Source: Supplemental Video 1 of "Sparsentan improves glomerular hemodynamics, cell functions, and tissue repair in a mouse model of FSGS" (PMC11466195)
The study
The authors use intravital multiphoton microscopy of the exposed kidney in anaesthetised mice to compare sparsentan (blocks the angiotensin II type 1 and endothelin A receptors) with losartan (blocks only the angiotensin receptor), in healthy mice and in a model of focal segmental glomerulosclerosis.

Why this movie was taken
It belongs to the acute agonist tests in healthy Ren1d-GCaMP5/tdTomato mice. Three panels, left to right: no-drug control, sparsentan, losartan (6 weeks of treatment). Endothelin-1 (50 ng/kg) with angiotensin II (400 ng/kg) is injected as a bolus into the carotid artery; the injection frame is not marked. Renin-lineage cells (arteriole smooth muscle, mesangial cells) express GCaMP5 (green, brighter when calcium rises) and calcium-insensitive tdTomato (red). Grey is plasma labelled with albumin-Alexa Fluor 680. The fields show glomeruli and their arterioles; other green or yellow signal is not identified. Methods give 526 ms per frame for time series; no clock or scale bar is visible.

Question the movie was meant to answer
Do calcium signal and the size of arterioles and glomeruli change after the injection, and does this differ between treatments?

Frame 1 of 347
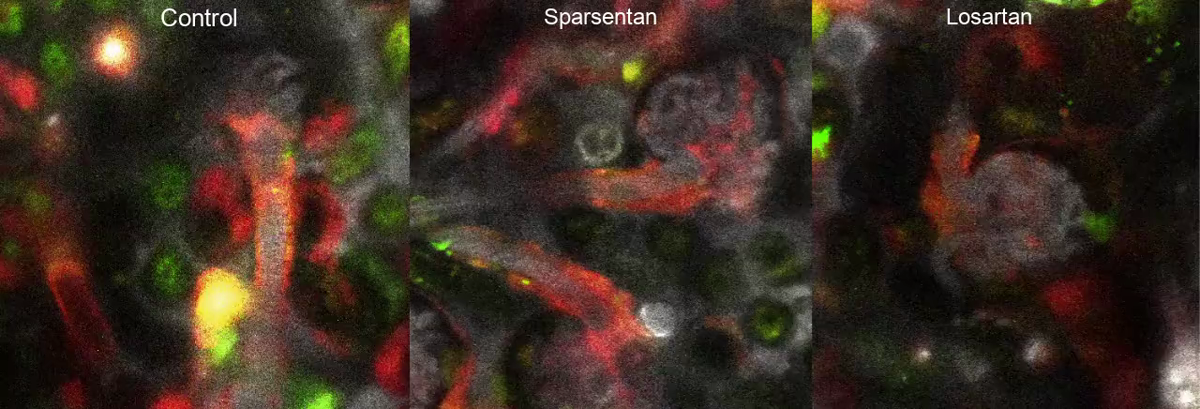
Each arteriole feeding or draining a glomerulus is a muscular tube whose calibre sets how much plasma reaches, and how hard it presses on, the capillary tuft. Angiotensin II (AT1 receptor) and endothelin-1 (mainly ETA on smooth muscle) are known to act through Gq to release stored calcium and open calcium entry; calcium-calmodulin then activates myosin light-chain kinase and the cell shortens. Mesangial cells, which hold the capillary loops together, carry the same receptors and can contract too. The bolus will test this: losartan should leave the endothelin arm open, whereas sparsentan should block both.

For now the vessels look open and at rest. In the control, albumin-labelled plasma fills a wide, straight arteriolar lumen leading to a partly sectioned capillary tuft, and the renin-lineage wall cells show mostly tdTomato with modest GCaMP5, consistent with low calcium. The sparsentan field holds two plasma-filled arterioles and a glomerulus with open loops and tdTomato-positive cells, probably mesangial, in its stalk; the losartan glomerulus is round and well perfused, with an arteriole at its pole. The very bright body beside the control arteriole is strong in both reporter channels and unidentified, so I would not read it as a calcium response. Baselines differ between animals, so each vessel must be compared with itself.

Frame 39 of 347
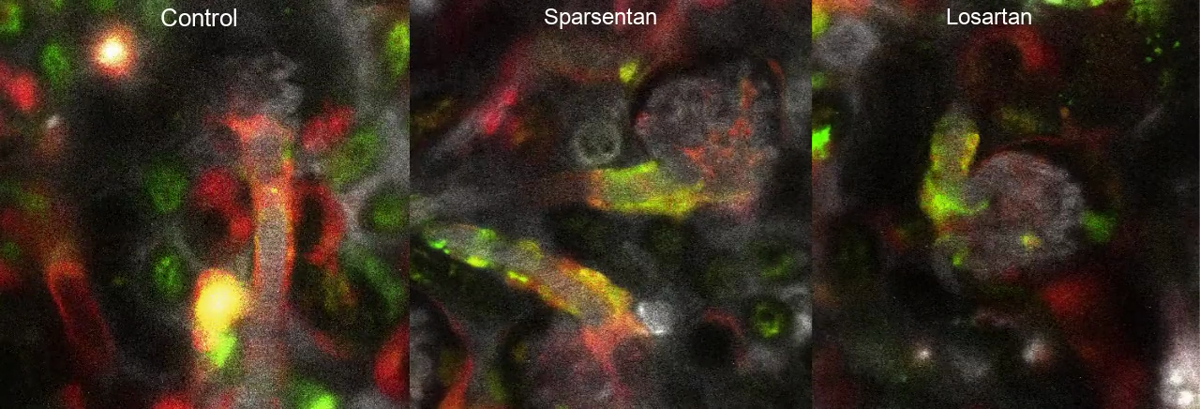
Mesangial cells inside the sparsentan glomerulus fire first: their GCaMP5 rises within a single frame, about 11 s into the movie. The muscle of the upper arteriole follows from its glomerular end outward over the next 1-5 s. The lower arteriole responds a few seconds later, again from its glomerular end and cell by cell, with bright and quiet neighbours side by side. Spread from tuft to vessel would fit an efferent arteriole reached after the capillaries, or gap-junction coupling with the mesangium; neither is shown. tdTomato rises far less than GCaMP5, so this is calcium rather than movement. Both lumens keep a broad plasma column, so strong contraction has not followed.

Under losartan, the arteriole at the pole switches on abruptly just before this frame, together with a few spots in the tuft, probably mesangial. Endothelin via ETA could explain that. The sparsentan response is less expected: block may be incomplete, or ETB receptors, whose activation also constricts rat afferent arterioles (PMC6318859), or stretch from a pressure rise may contribute.

The control arteriole remains at baseline. With injection times unmarked, that need not mean insensitivity. The losartan panel also repeats every third image, so its true speed, and any latency between panels, is uncertain.

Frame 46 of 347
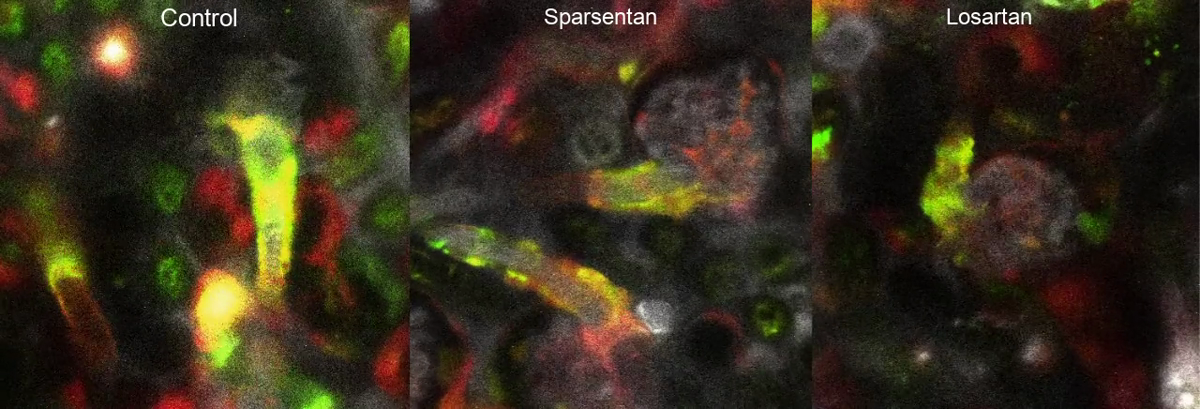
The control arteriole now responds strongly, so its earlier quiet was only timing. Its muscle goes from baseline to bright GCaMP5 within about 1 s, the middle and the stretch away from the tuft rising together. The glomerular end and the renin-lineage cells at the tuft's base, probably mesangial, follow one image later. Spread toward the glomerulus could do this, but so could a scan moving down the field, so the direction is unproven. A neighbouring vessel follows. Contraction begins within 1-2 s: the stretch away from the tuft loses about a fifth of its outer width and the walls draw in on the plasma column, as expected once myosin light chains are phosphorylated. Flow downstream falls at once. Plasma in the tuft dims by about a third and then partly returns, and the peritubular capillaries beside the arteriole start to empty.

Under losartan, the arteriole's calcium stays high while its lumen closes down. Its tuft loses about a fifth of its plasma signal and draws in slightly, probably from reduced inflow, and the possible mesangial spots fade.

The sparsentan arterioles keep their calcium signal yet remain open, so calcium and constriction are, so far, poorly matched there.

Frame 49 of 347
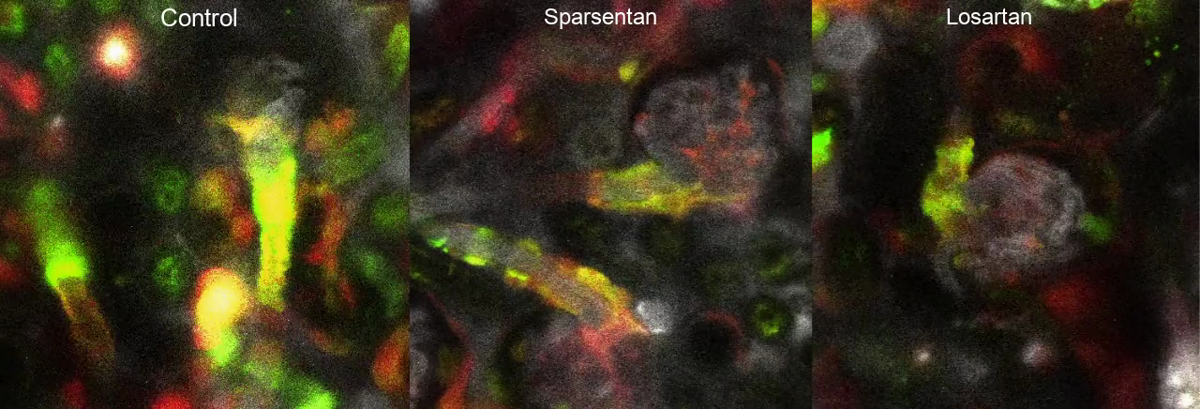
In the control kidney, the calcium response now recruits cells beyond the main arteriole while its muscle keeps shortening. The neighbouring vessel's GCaMP5 climbs over about 1.5 s but stops at a sharp border; the adjoining segment brightens only slightly, so the signal is not simply conducting freely between these cells. That segment may receive agonist later or be less responsive. Reporter-positive cells flanking the main arteriole, until now almost purely tdTomato, then gain GCaMP5 on both sides within about one frame of each other, roughly 2.5 s after the muscle. One lights first at its edge away from the arteriole and about half a second later across most of its body, so calcium may spread within it, perhaps after agonist arrived by nearby capillaries. These cells curve around dark hollows and are probably tubule wall rather than pericytes: collecting-duct principal cells form the largest renin-lineage group in adult kidney (PMC11395489).

The main arteriole's plasma column is now lost along most of the stretch away from the tuft, whereas its glomerular end still holds plasma. The peritubular capillaries go on emptying, as expected with low flow.

Sparsentan arterioles stay open with calcium raised. The losartan arteriole remains narrowed, but its tuft refills within about 1 s, so that loss of plasma was brief.

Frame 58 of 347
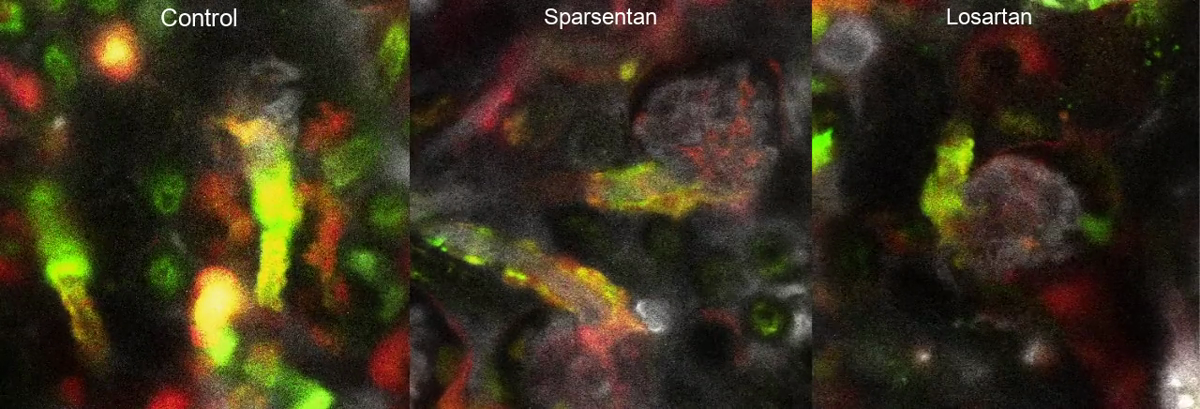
In the control kidney, the arteriolar muscle holds its calcium up and stays contracted, while the flanking reporter-positive cells fire only a brief transient. The cell that lit first loses most of its GCaMP5 signal within about 4 s, returning toward tdTomato alone. A smaller cell beside it peaks about half a second later and then fades. In the strand on the other side, the lower lobe peaks about a second after the upper part. tdTomato rises there too, because the strand is closing in on its hollow, so a travelling wave is not secure. If the hollow is a tubule lumen, it is probably emptying as filtration falls. Store release followed by rapid pumping could explain the brief rises, whereas sustained calcium in the muscle probably needs continued entry.

The neighbouring vessel's quiet segment now gains GCaMP5 and narrows just past the sharp border. It was late rather than unresponsive, with slow recruitment across the junction or delayed agonist arrival both possible.

The main arteriole is about a third narrower than at rest away from the tuft, and nearby capillaries stay largely empty. Sparsentan arterioles still carry broad plasma columns; a tubule beside the upper one and the plasma around it fade, from tissue shift or reduced capillary filling. The losartan arteriole stays narrowed beside a perfused tuft.

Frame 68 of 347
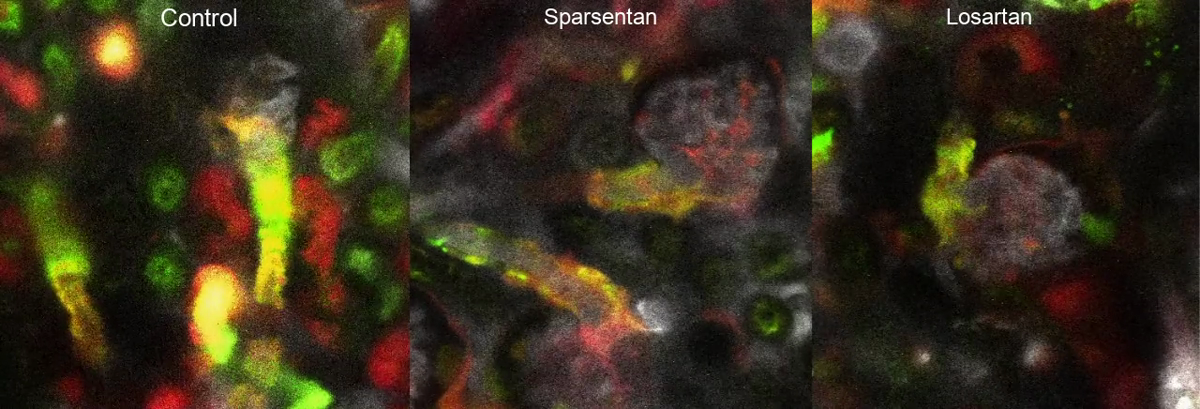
The calcium response is now starting to wane, but tone is not. In the control kidney, the flanking reporter-positive cells on both sides finish their transients and return almost entirely to tdTomato within about 4-5 s. The muscle declines more slowly and unevenly: GCaMP5 fades in the stretch away from the tuft while the middle stays bright. The neighbouring vessel's bright edge at the sharp border dims too. Pumping by SERCA and plasma-membrane transporters, plus dilution of the bolus, could explain this.

The control lumen does not visibly reopen. Myosin dephosphorylates slowly, and in other smooth muscle Rho-kinase inhibits its phosphatase, so force can outlast peak calcium; that is probably happening here. The curved strand beside the arteriole fills in almost all of its hollow, and nearby capillaries remain empty, both consistent with little filtration and flow.

The losartan arteriole also dims in patches, keeping bright cells at its upper edge, and stays narrow. Its tuft loses about a fifth of its plasma signal for 2-3 s and then refills, a second dip like the first and about 8 s of movie time after it. Vasomotion or slow breathing movement could cause this. Sparsentan arterioles lose about a fifth of their GCaMP5 signal and still carry broad plasma columns, so raised calcium has not produced closure there.

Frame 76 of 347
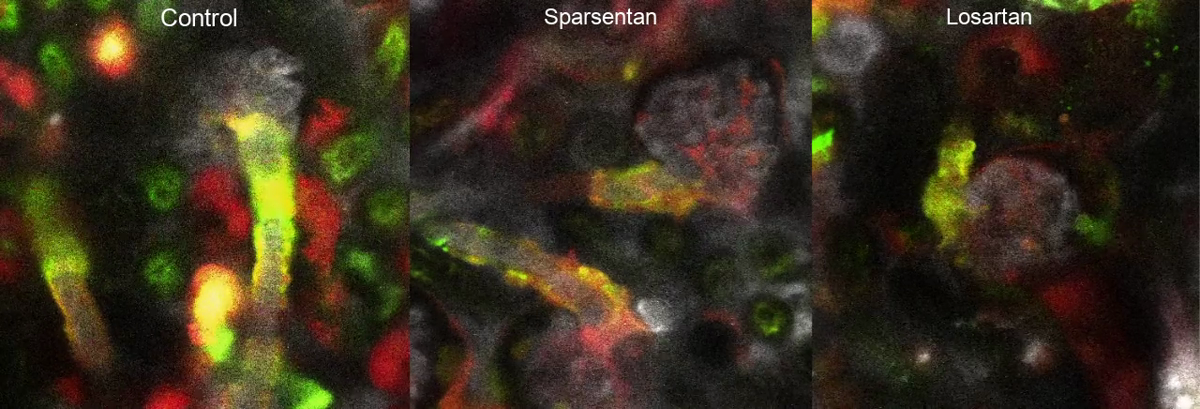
The control vessels are now relaxing, and they reopen where calcium had fallen most. In the stretch of the main arteriole away from the tuft, the walls separate over about 2 s to nearly their resting width and a plasma column returns between them as GCaMP5 drops further. The neighbouring vessel's late-recruited segment widens and refills at almost the same time, while the muscle across the sharp border keeps more calcium signal. So tone outlasted peak calcium only by several seconds, probably the time phosphatase needs to dephosphorylate myosin and let cross-bridges release.

The main arteriole's middle stays bright and shows no clear lumen. The tuft nevertheless brightens abruptly with plasma, to well above its resting level and over a broader area, as expected if inflow surges back and this vessel is afferent. A small focal shift could add to the refilling, but the parting walls favour real dilation. The capillaries around nearby tubules have barely refilled yet.

The losartan arteriole remains narrow and calcium-bright, and its tuft dips in plasma and outline a third time, at about the same spacing as before, so a rhythm rather than a chance shift is likely. In the lower sparsentan arteriole, bright muscle spots fade, with the lumen still open.

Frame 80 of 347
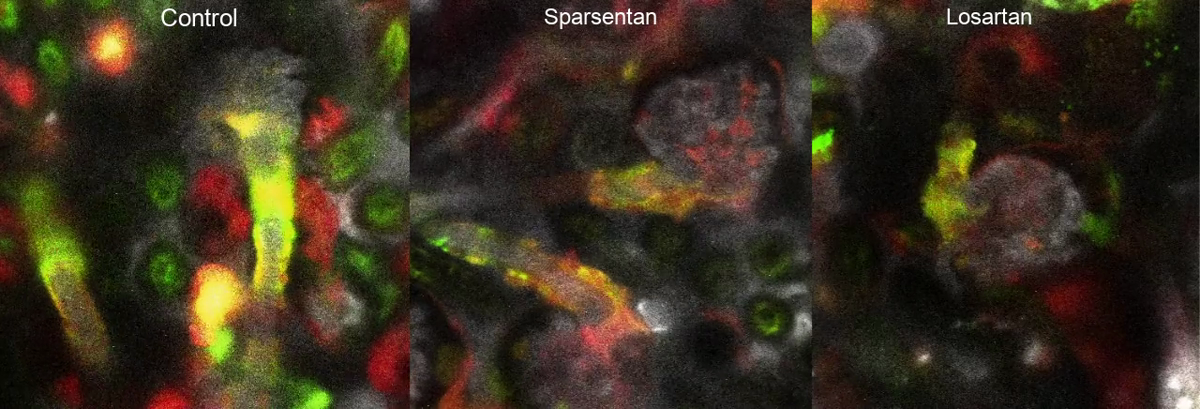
Blood flow is now returning downstream of the control arteriole. Over about 1-2 s, albumin-labelled plasma reappears in narrow spaces beside the flanking strand and around nearby rounded profiles, probably the same peritubular capillaries that emptied when the arteriole closed. Those close to the arteriole regain most of their resting signal, while a wider region beyond them refills only partly. Plasma signal in the tuft falls over the same second. This order, arteriole and tuft first and capillaries about 2 s later, is as expected if lower vascular resistance lets more plasma through the glomeruli and out into the capillary network. Some tubule profiles also change outline, so a focal shift may exaggerate the refilling.

The main arteriole keeps its recovered plasma column, but its wall does not relax further: GCaMP5 stays high in the middle, where no clear lumen shows. The flanking cells stay almost purely tdTomato, with no second transient.

The losartan tuft regains area and plasma signal while its arteriole stays narrow and calcium-bright, so this dip was as brief as the earlier ones. The sparsentan vessels are essentially unchanged and open.

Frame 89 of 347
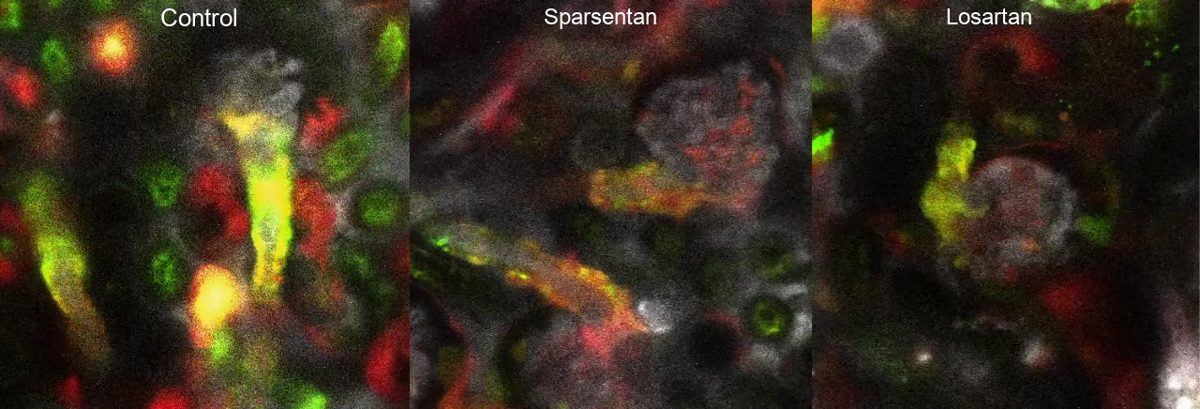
The control arterioles did not settle into full relaxation: both narrow again within about 3-5 s. In the main arteriole, the walls close over the recovered plasma column in the stretch away from the tuft, leaving an oval pocket of plasma just below the calcium-bright middle. The neighbouring vessel's late-recruited segment also loses plasma width, and its wall signal thickens. GCaMP5 stays raised in the main arteriole without a clear new surge, so renewed tone probably rests on residual calcium or sensitised myofilaments; a vasomotion-like cycle or myogenic response to returning pressure is also possible. The capillaries beside the tubules lose about a third of their plasma over the same seconds, which supports a real fall in flow, although tubule profiles fade as well and some of it may be focal.

The control tuft keeps plasma-filled loops, and they brighten as the arteriole narrows. That is unexpected if the narrowed vessel is its only inflow; trapped plasma, an efferent identity or tuft movement could explain it. The flanking cells remain quiet, so no new agonist wave is evident there.

The losartan tuft dips again at the end, the fourth at similar spacing, beside an arteriole still narrow. Sparsentan arterioles remain open.

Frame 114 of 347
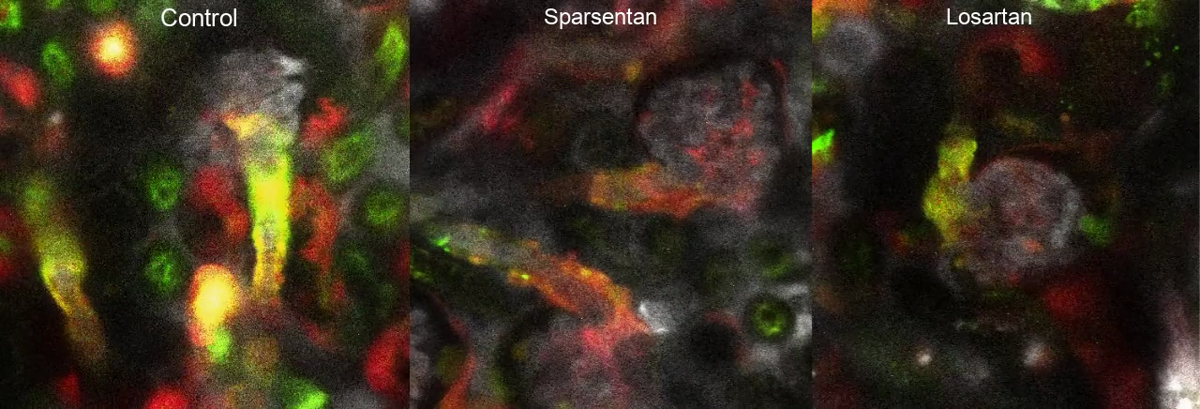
The sparsentan arterioles are now switching their calcium signal off, while the control and losartan arterioles keep most of theirs. Over about 13 s, the muscle of both sparsentan vessels loses GCaMP5 gradually, shifting toward tdTomato alone in the segments nearest the glomeruli, with a few bright spots left in the lower one. A steady decline without closure suggests clearance outpacing weak calcium entry, probably because few receptors remain available to sustain it.

The control arteriole's middle stays intensely calcium-bright, with little plasma beyond the persistent pocket and the still narrow stretch below it. This plateau probably reflects continued calcium entry rather than one store release. The small flanking cell by the narrow stretch fires a second transient in the last 4 s, about a third as strong as its first and already falling. Its tdTomato barely changes, so this is calcium rather than focus; the lower lobe opposite gains only slightly. Plasma in the control tuft climbs to nearly twice its resting signal while the surrounding capillaries stay mostly empty, so blood is pooling in the tuft or the tuft has moved into the focal plane.

The losartan arteriole dims only slightly and stays narrow. Its tuft refills within seconds and dips once more, weakly, so the rhythm is dying away.

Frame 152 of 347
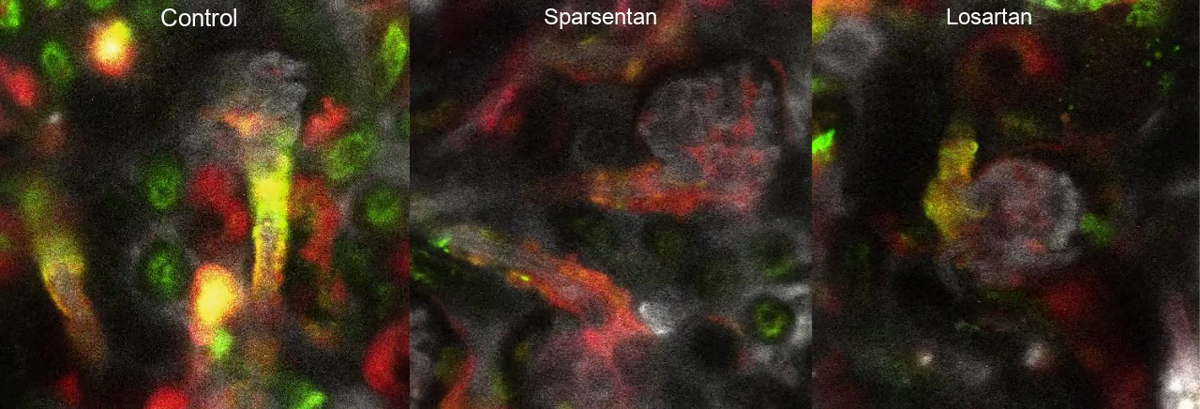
The control muscle is clearing calcium in the stretch away from the tuft, and flow there recovers slightly, but calibre hardly changes. Over about 20 s, GCaMP5 falls relative to tdTomato in that stretch and the plasma column between its walls becomes brighter and more continuous. The walls stay only about two thirds as far apart as at rest. The neighbouring vessel's late-recruited segment refills in the same way. Plasma returns early around one nearby tubule and stays there, probably a peritubular capillary regaining flow, while the spaces on the arteriole's other side remain depleted. Tuft plasma falls back toward its resting level.

Recovery remains local. The main arteriole's middle stays calcium-bright with no clear lumen, so sustained calcium entry probably persists there. The renin-lineage cell at the tuft's base, possibly mesangial, loses GCaMP5 signal and shifts toward tdTomato; the small flanking cell's second transient dies away.

Both sparsentan arterioles lose still more GCaMP5, come close to baseline and keep clear plasma lanes. The losartan arteriole dims slowly but stays calcium-raised and narrow beside a perfused, now steadier tuft, as endothelin signalling left open by losartan could explain.

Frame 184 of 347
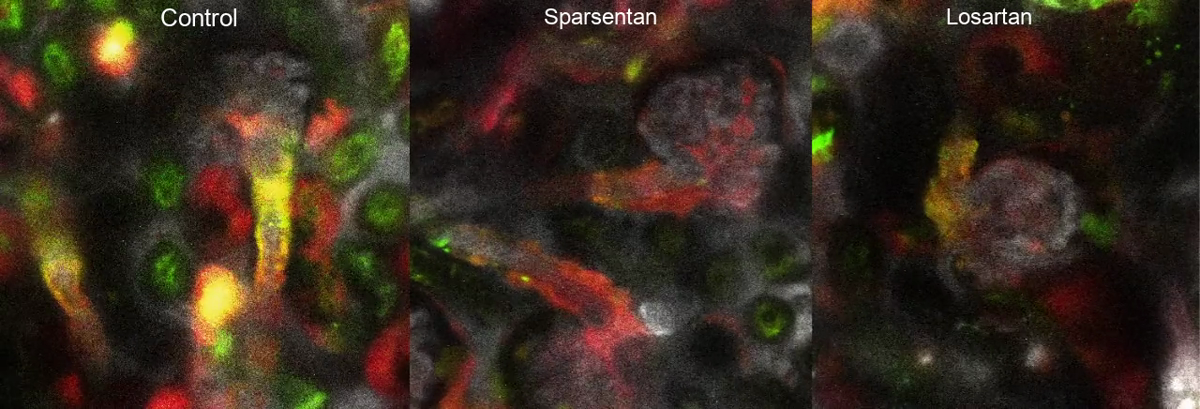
The long calcium plateau is subsiding in the control and losartan arterioles, slowly and without full recovery. Over about 17 s, the control arteriole's middle and glomerular end lose some GCaMP5 signal relative to tdTomato. Calcium entry is probably diminishing as agonist clears and receptors desensitise, letting pumps gain ground. The plasma pocket below the middle lengthens a little toward the tuft, but the brightest part of the wall still shows no clear lumen. The stretch away from the tuft keeps its narrowed plasma column throughout. The flanking cells show no new transient. Plasma in the spaces around tubules on the strand's side begins to return, gradually in the wider region and mainly over the last few seconds close to the arteriole. The gradual part probably reports recovering capillary flow; the late part coincides with shifting tubule outlines and is less secure.

The losartan arteriole also shifts gradually toward tdTomato but stays narrow. Lower calcium has therefore not yet reopened it; lingering myosin phosphorylation or residual endothelin signalling could maintain tone. Its tuft stays perfused and steady.

The sparsentan arterioles are back close to their resting GCaMP5 level and remain open.

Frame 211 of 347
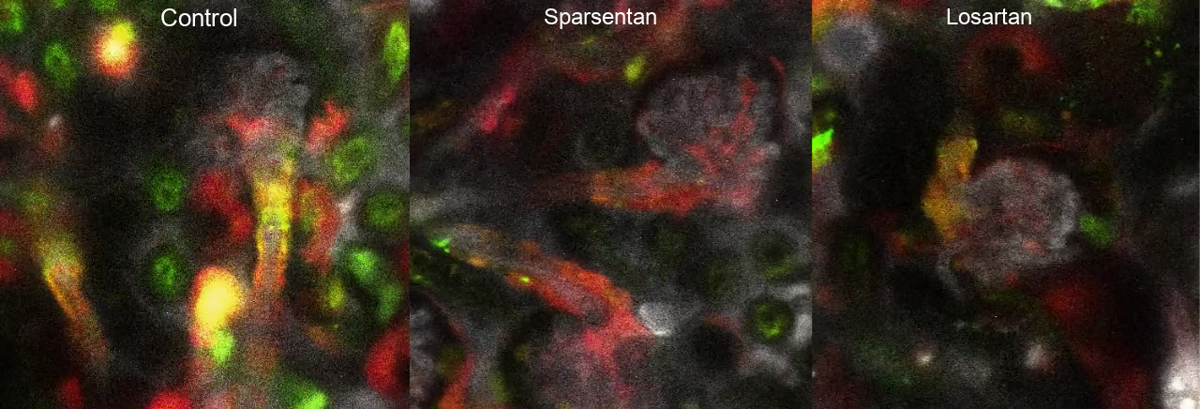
Capillary flow around the control arteriole is recovering further while its muscle slowly comes down from the calcium plateau. Over about 14 s, plasma in the spaces around tubules on the strand's side brightens to most of its resting level, as expected if downstream flow is returning; neighbouring tubule profiles brighten too, so a focal shift may add to it. GCaMP5 weakens in the arteriole's middle, most clearly toward the glomerular end, while the stretch away from the tuft keeps its plasma column between walls of mixed GCaMP5 and tdTomato signal. The middle still has no clear lumen, so residual calcium entry probably keeps that muscle partly contracted. The strand's filled-in hollow gains GCaMP5-channel signal for several seconds, and a small spot beneath its lower lobe brightens early and persists. tdTomato rises there as well and unidentified signal in adjacent tubules strengthens, so tissue movement is likelier than a new agonist response.

The losartan arteriole dims further but remains calcium-raised and narrow, so its recovery still lags. Its tuft holds a steady size. The sparsentan arterioles stay tdTomato-dominated, with plasma lanes open, and show no sustained second calcium rise.

